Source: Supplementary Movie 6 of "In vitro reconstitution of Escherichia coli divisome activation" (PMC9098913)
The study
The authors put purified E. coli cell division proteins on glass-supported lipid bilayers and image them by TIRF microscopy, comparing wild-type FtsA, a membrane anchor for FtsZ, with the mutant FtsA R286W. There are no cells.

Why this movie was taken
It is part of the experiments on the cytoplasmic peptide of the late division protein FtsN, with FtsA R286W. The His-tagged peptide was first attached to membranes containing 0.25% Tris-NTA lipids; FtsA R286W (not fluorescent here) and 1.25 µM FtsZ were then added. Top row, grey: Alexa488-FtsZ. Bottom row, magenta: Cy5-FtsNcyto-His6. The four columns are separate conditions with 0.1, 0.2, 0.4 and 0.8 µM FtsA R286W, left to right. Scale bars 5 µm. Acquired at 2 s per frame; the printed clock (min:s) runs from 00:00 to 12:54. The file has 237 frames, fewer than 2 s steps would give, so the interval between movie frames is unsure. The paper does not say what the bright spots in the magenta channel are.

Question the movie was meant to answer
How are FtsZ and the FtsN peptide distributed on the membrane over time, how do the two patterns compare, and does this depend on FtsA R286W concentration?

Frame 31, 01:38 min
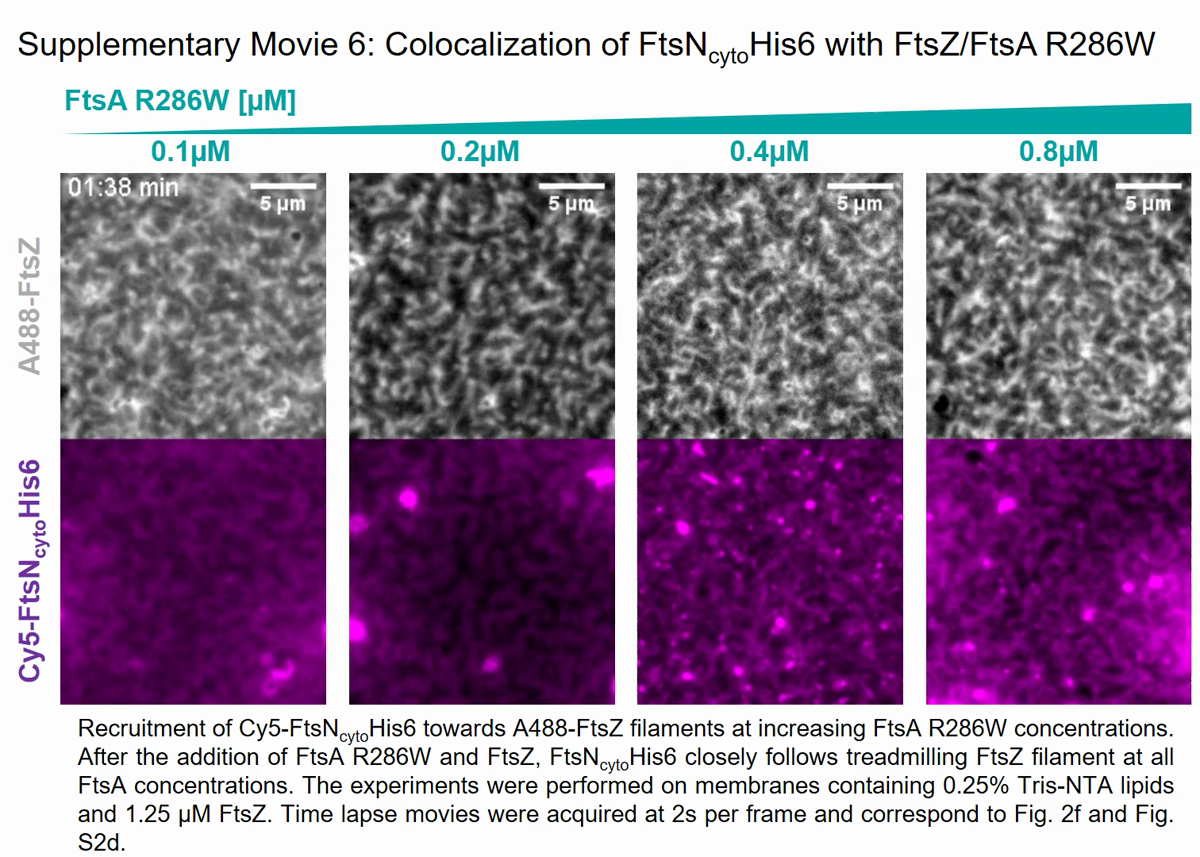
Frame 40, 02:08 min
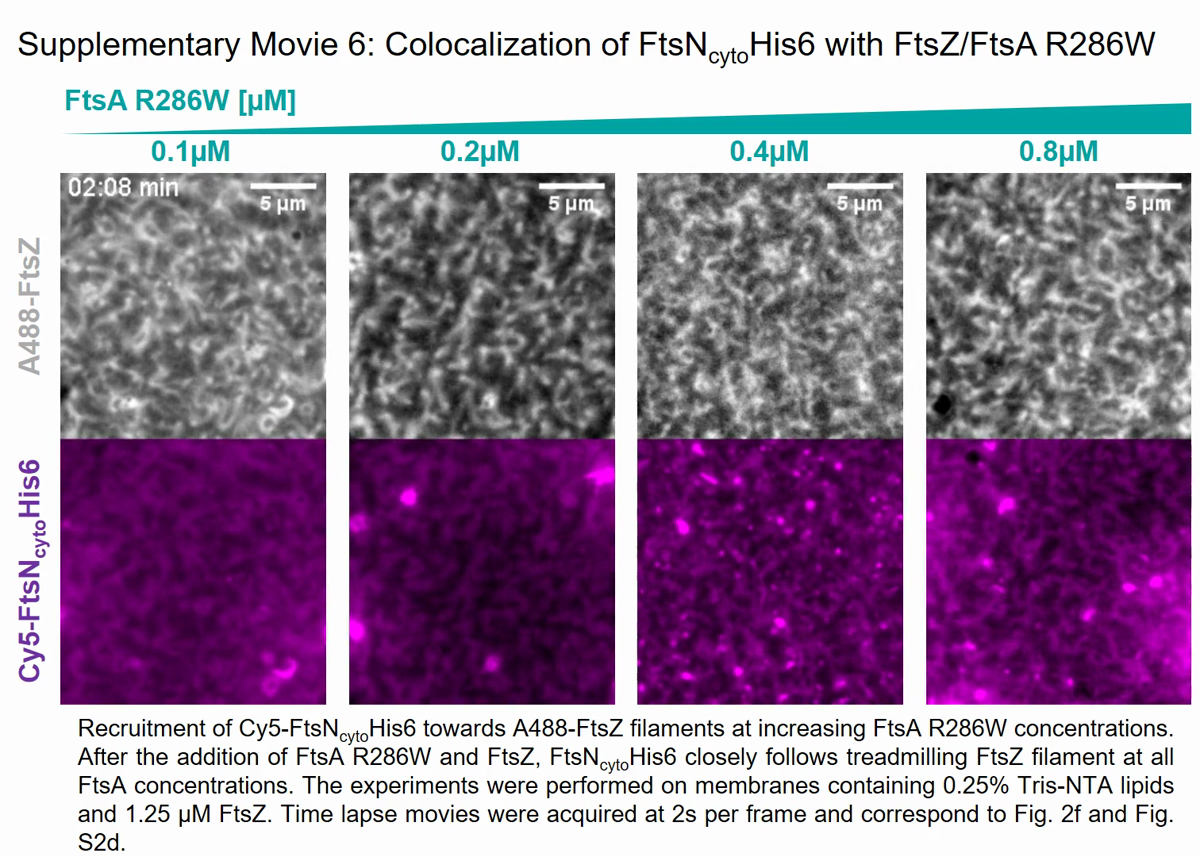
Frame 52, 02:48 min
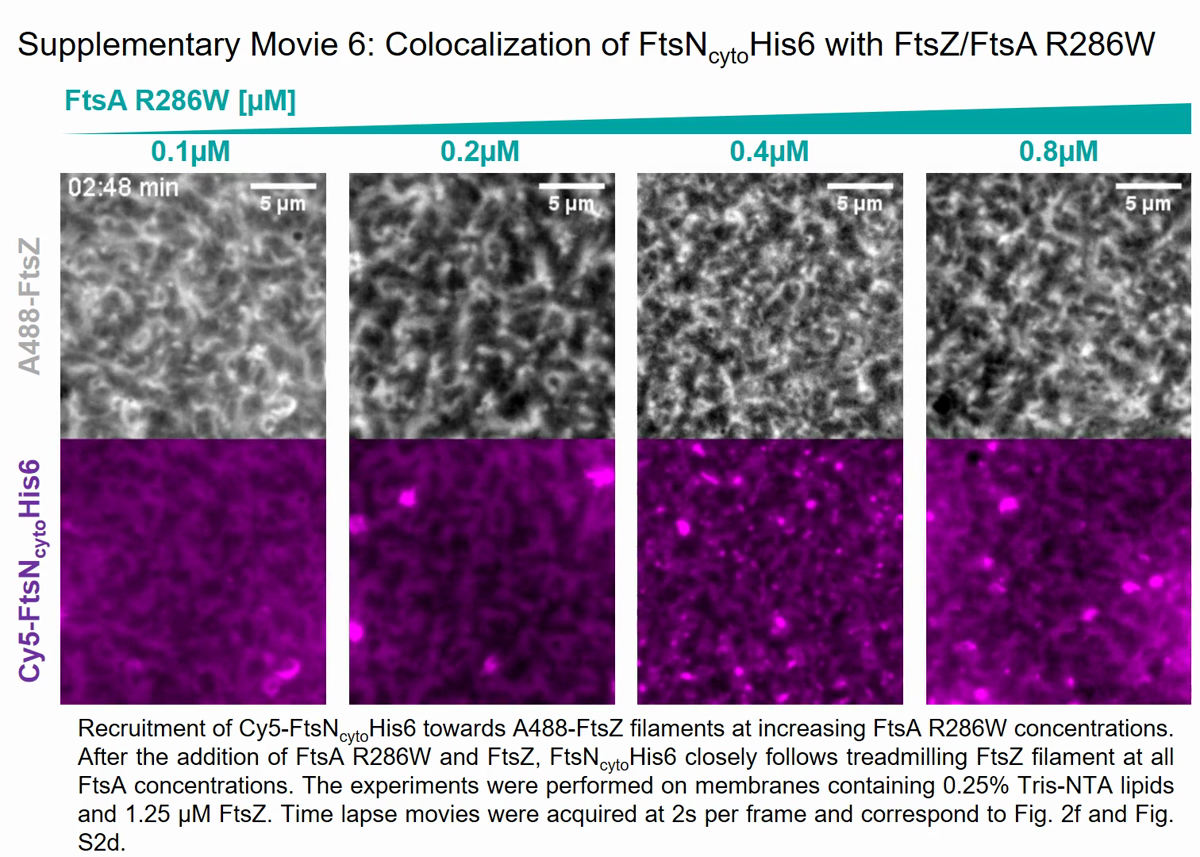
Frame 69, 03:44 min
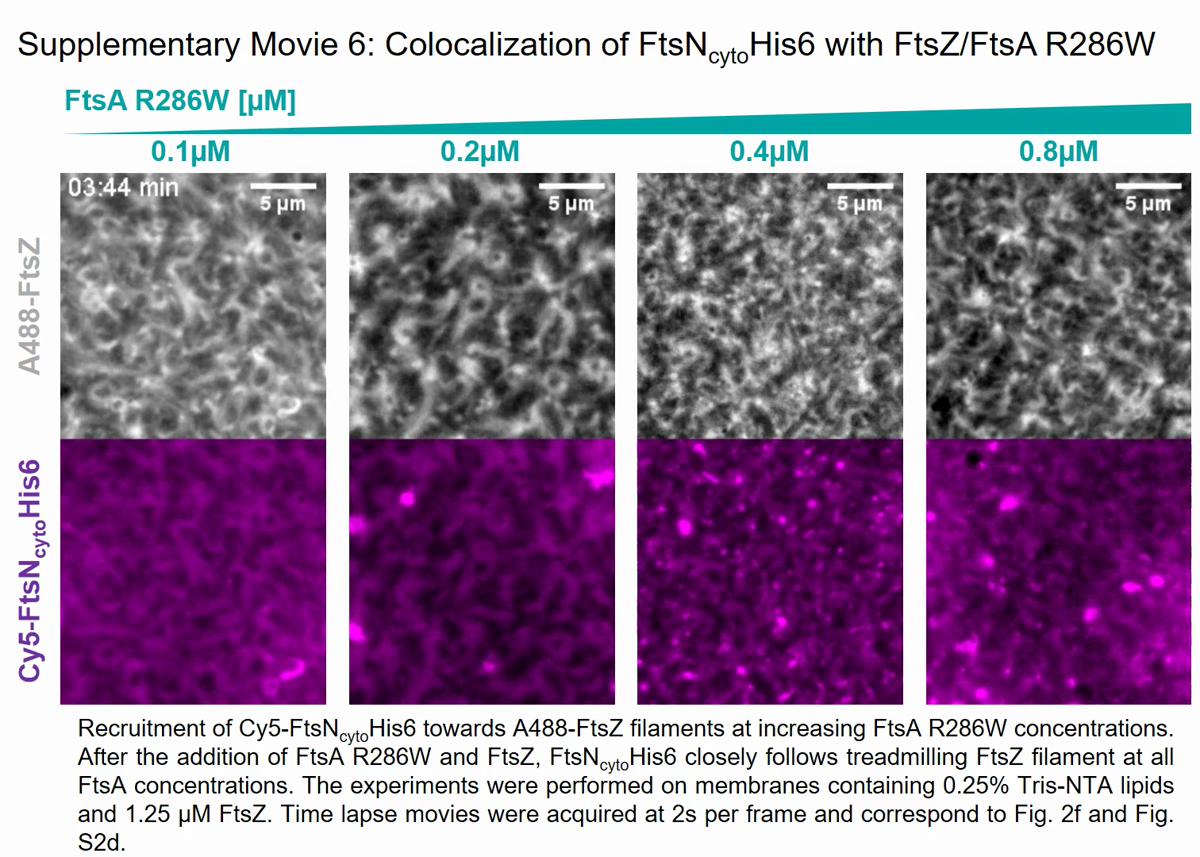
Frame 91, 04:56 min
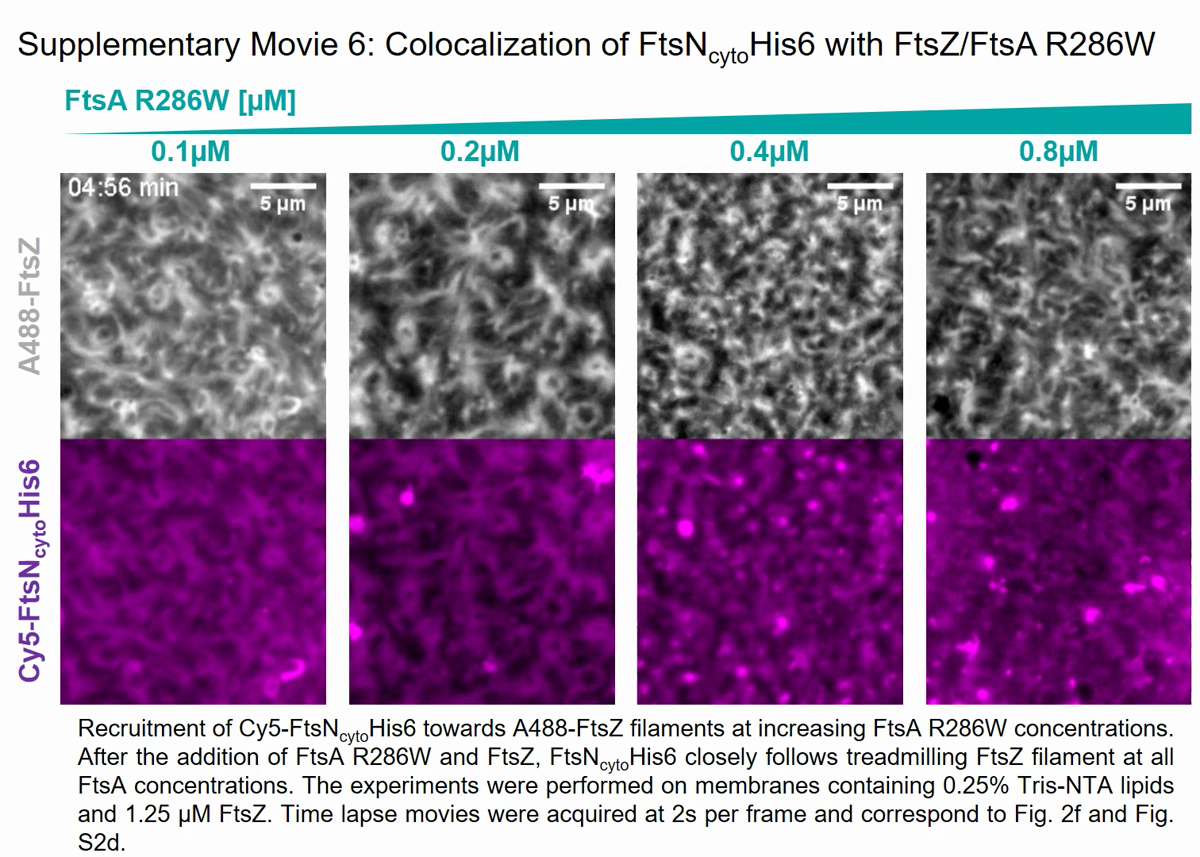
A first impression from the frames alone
A fixed round peptide body becomes triangular and then spiked while FtsZ strands rearrange beside it. The frames show a compact, roughly round body at 1:38 that is triangular by about 9:10 to 9:40 and drawn out into a taller spike by 11:02 to 12:54. Its position barely changes. FtsZ has bright strands or a hook near the same place late in the movie. A focus change should blur or shrink all bodies alike, whereas this one gains corners. Inference: the body may be an attached vesicle or membrane lump being deformed by FtsA R286W and FtsZ filaments. The background does not say what the bodies are, and the notes mention the shape change only briefly. Similar changes with wild-type FtsA mean R286W is not specifically required.

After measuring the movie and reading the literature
A few peptide-coated blobs grow spikes or tubes
On artificial membranes carrying bacterial division proteins, a few of the bright blobs stuck to the surface change over minutes from compact to spiked, armed or tube-like shapes, while most blobs stay round, and the cause is untested.

Two tests that would decide the cause cannot be run here: a lipid dye, and a long recording with FtsZ, FtsA, peptide or GTP left out. The identity of the bodies and the driver of their shape change are therefore inference.

The observation itself holds. The body at 0.8 µM FtsA R286W is compact, slightly oval and about 1.1-1.5 µm tall until about 9 min. It then grows a spike, reaching 2.3 µm, and its outline becomes concave (solidity 0.97 to 0.78). Its edges stay equally sharp and a neighbour stays round in the same frames, so focus is an unlikely cause.

It is a minority behaviour. Across the FtsN channel of Movies 5 to 8, 6 of 35 bodies that were compact after FtsZ arrival became irregular by a fixed rule; 29 stayed round. Only two of the six, both in this panel, are convincing by eye. The rule misses a third body here that fills in from three puncta, and two bodies in Movie 5 with wild-type FtsA: one extends a process about 4 µm long and one goes from ring to diamond. So R286W is not specifically required. None of 7 bodies in Movie 7 changed. Irregular bodies also exist before FtsZ is added, 12 of 43 at frame 1 against 23 of 52 late, so shape alone does not prove action by the proteins.

The best single reading, at about 50%, is that the changing bodies are vesicle remnants or folds remodelled by their protein coat. A thin curved process and hollow FtsA outlines favour membrane. FtsZ lies on the body and follows its outline for much of the movie. However, FtsZ is scarce where the spike will form and is not clearly raised there later, and its alignment weakens when the spike is tallest. The first reader's idea of neighbouring strands shaping the corners is not supported. A growing protein aggregate and passive vesicle spreading remain open.

Bending of vesicles by these proteins is known: FtsA-FtsN filaments indent liposomes (PMC7613929), and FtsA-FtsZ and FtsZ deform vesicles. The source paper shows one example without comment, a body in Fig. 2f with wild-type FtsA that turns from compact to spindle-shaped; no text passage found discusses it. Fig. S2 was unavailable. What is left as new is a small, uncontrolled live record of a few surface-attached bodies changing shape.

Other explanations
These are full alternatives to the 50% above, except the first, which is a version of it.
Within the 50%: FtsA-FtsN double filaments, rather than FtsZ, drive the change. For: such filaments indent liposomes (PMC7613929); low FtsZ before the spike. Against: FtsZ is on the body. Untested without an FtsZ-free control.
Protein aggregate that grows or recruits more protein (about 22%). For: A's area rises from 1.12 to 1.97 µm²; E fills in from three puncta, 0.32 to 1.91 µm²; no lipid dye. Against: thin curved process and hollow outlines.
Passive collapse, spreading or settling of a vesicle or tube (about 23%). For: the tube doubles in length between frames 42 and 48, which could be settling into the TIRF layer; few bodies change; no control without proteins. Against: A changes gradually after 9 min in focus.
Focus, saturation, drift or compression (about 5%). Against: constant edge sharpness, steady neighbour, stable clipping.

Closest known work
Nearest: PMC7613929 (passages opened). FtsA with the FtsN cytoplasmic peptide forms double filaments that indent liposomes from outside; FtsA alone does not. Same protein pair and outside geometry; differs in EM of small liposomes, no FtsZ, no time course.
PMC7527988 (passages opened): FtsA-FtsZ inside liposomes gives protrusions, necks and micrometre tubes. Same proteins; differs in being enclosed and without FtsN.
PMC8175707 (passages opened): FtsZ-YFP-mts, or FtsZ with ZipA, forms cones and coiled tubes on deflated vesicles. Same filament; differs in anchor, no FtsA or FtsN.
PMC7351846 (abstract only): theory of vesicles deforming by ligand binding to a supported bilayer, relevant to passive spreading.
Left as new: a live, minutes-long record of a few surface-attached bodies changing shape in the combined FtsZ, FtsA and FtsN-peptide system. Whether they are membrane is not shown.

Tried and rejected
Claim that the change is general: rejected, 29 of 35 compact bodies stay round.
Claim that roundness is the state before FtsZ: rejected, 12 of 43 bodies are already irregular at frame 1.
Claim that neighbouring FtsZ strands draw out the spike: not supported.
Following A itself back to frame 1: not possible with confidence; the field match across FtsZ addition is weak in that panel (NCC 0.34).
Lobe test in other bodies: D's new area goes from below average FtsZ (rank 0.04 at frame 20) to at most 0.87; only E reaches high FtsZ (0.99 at frame 200). Body C was not found by the masks; B merges with background.
Movie 5, 0.4 µM body: channels could not be registered (NCC 0.15-0.19); with an assumed offset FtsZ does not follow it at most frames (rank 0.02-0.95), so it gives no support. The Movie 5 tube: outline alignment was mixed, rank 0.81, 1.00 and 0.57 at frames 120, 160, 190.
Two of the six automatic changes (Movie 6 0.4 µM at 880,498 and Movie 8 0.1 µM) look like network background.

